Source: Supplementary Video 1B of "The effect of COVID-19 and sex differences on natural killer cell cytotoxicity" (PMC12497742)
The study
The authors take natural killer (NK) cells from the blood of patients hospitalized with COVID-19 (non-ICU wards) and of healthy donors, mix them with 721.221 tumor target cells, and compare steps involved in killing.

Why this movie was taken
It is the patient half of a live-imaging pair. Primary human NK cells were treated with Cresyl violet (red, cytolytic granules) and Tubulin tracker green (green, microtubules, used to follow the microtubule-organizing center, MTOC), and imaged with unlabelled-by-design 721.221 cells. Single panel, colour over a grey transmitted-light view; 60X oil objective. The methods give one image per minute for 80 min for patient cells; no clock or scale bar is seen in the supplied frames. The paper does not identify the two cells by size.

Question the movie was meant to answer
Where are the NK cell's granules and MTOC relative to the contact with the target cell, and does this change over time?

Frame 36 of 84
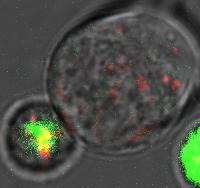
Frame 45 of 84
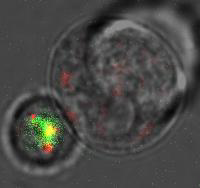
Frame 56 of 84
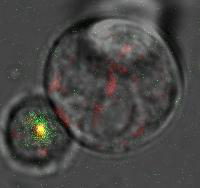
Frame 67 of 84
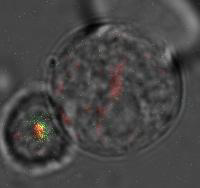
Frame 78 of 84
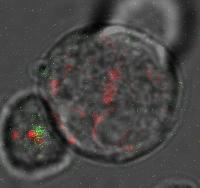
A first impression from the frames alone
Lasting Cresyl violet band on the target's side of the synapse, starting just after granules touched the contact. Seen: a thin stain just across the boundary appears at frame 34, forms a clear band by frames 38-41, peaks around frames 50-60, and persists in shrinking and lengthening patches to frame 84. Briefer stain was there at frames 22-24. The notes place the NK cell's closest granule approach at frames 32-33. Established: attacked tumor cells can move lysosomes to the synapse, and lytic granules release their content there. Inference: it could be transferred granule material, a target lysosomal defence, or dyed membrane. It outlasts the NK cell's own granule signal and no killing is seen, so a target-side response is at least as likely as delivery.

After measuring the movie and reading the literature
Red dye patch beside an NK cell contact
In one filmed cell pair, a lasting red dye patch sits in the target cell beside the attached natural killer cell, but the target already held the same dye and has similar patches away from the contact, so neither delivery nor a defence response is shown.

The tests that would settle this cannot be run on this movie: a target-only dye control, a lysosome or degranulation marker, a z-stack, and further conjugates. Everything below is one conjugate.

An NK cell kills by bringing lytic granules to its contact with a target and releasing them there. The first reader saw the granule dye, Cresyl violet, on the target's side of that contact from frame 34.

The stain is real. It is above threshold in 49 of 51 frames from 34 to 84, against 1 of 10 frames just before, and lies about 5 pixels to the target side of the boundary. The timing holds too: one NK granule cluster reaches the contact at frames 32-33, fades at 34 and is gone at 35, when a small red spot lies on the boundary. It is the only sizeable cluster loss at the contact in our count, though clusters also vanish far from it.

What the stain is remains open. The target holds red at its centre from frame 1. Two patches lie on its margin outside the contact, in 42 and 31 of the same 51 frames, and both were sustained before the band. The contact band outshines both in only 28 of 51 frames. This largely meets the first reader's refuting condition, though on a target with an NK cell attached elsewhere.

The best reading, about even odds, is that the band is one of the target's own stained compartments lying near the contact. Target core stain persists while NK red falls about ninefold. A test of one part came out against it: target sharpness does not follow the band, so a focus change does not explain its arrival. Its onset straight after the touch and its persistence also speak against chance, so directed lysosome movement and granule release each keep about 20%.

The healthy-donor movie does not repeat the band (0 of 1), but its target is unstained in the frames sampled, so it is a weak control.

Figure 4A shows red in the target and at the contact without comment; the paper measures NK granule and MTOC distances and synapse width. Target vesicles gathering at killer-cell contacts are published for breast cancer and melanoma cells facing NK cells and melanoma facing CTL, where conventional targets barely showed it. What is left as new is a single unmarked example in 721.221. The practical message is a caution, for this movie: the granule dye also labels the target.

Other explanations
1. Directed movement of target lysosomes to the synapse (about 20%). For: persistence at the contact; rim red lies in the NK-facing and lower parts, little from 210 to 330 deg. Against: off-contact patches; brightest of three in only 28 of 51 frames; conventional targets barely exposed such vesicles in the melanoma study. Untested: no target marker.
2. Granule material or dye released by the NK cell (about 20%). For: the touch-fade-spot sequence, f32-35. In a count of NK clusters lost by the next frame, 8 were flagged: 4 lie far from the contact (f23, 27, 40, 48), 1 midway (f30), 2 are the cluster at the contact and its residue (f34, 36), and 1 (f78) lies at the band position. So the only sizeable loss at the contact is the one that precedes the band, but clusters also vanish elsewhere. Earlier stain at f20-24 may have slid to 165-170 deg. Against: the band grows until about f50; the target was already stained. Untested: no degranulation reporter; one-minute sampling.
3. Red inside the NK cell, cleft or out-of-focus glow (about 8%). Against: offset to the target side; single plane, not excluded.
4. Display or compression artefact (about 2%). Blocky chroma is visible, but the patch follows the boundary for 51 frames and no repeated frames were found.

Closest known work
Nearest: PMC11458426 (opened): MVBs and CD63 gather on the tumour side of NK synapses with actin remodelling. Same: NK cells, target side. Differs: breast cancer and melanoma targets, specific markers.
PMC4785227 (opened): melanoma lysosomes/late endosomes move to the CTL synapse after granule polarization. Same: target-side vesicles, granule-first order. Differs: CTL, CD107a/CD63 markers, many conjugates; conventional targets (JY, an EBV-transformed B line, is the one named) barely exposed vesicles.
PMC7519227 (opened): NK cells leave SMAPs and CD63+ vesicles at the synapse, relevant to rival 2.
Abstracts only: PMC8330931, PMC3172191. PMC8849291 could not be opened; summarized in PMC11458426.
Left as new: only the cell pairing (721.221 with a patient NK cell), seen once with an unspecific dye.

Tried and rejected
Focus change as the cause of the band: not supported by target sharpness or contrast, nor by shared variation among patches. NK bleed-through: band is spatially separate with a different time course. Tubulin dye carried across: mean green at the band is only 0.4-3.2. Dye balance between cells: unusable, NK red saturates at 255 and green falls too (143k to 62k, f34-40). Video1 as negative control: weak, unstained target. Fixed-box sums at f18-20 are contaminated by NK red and were ignored. The corner reading of 91 at f39 is a passing green cell.

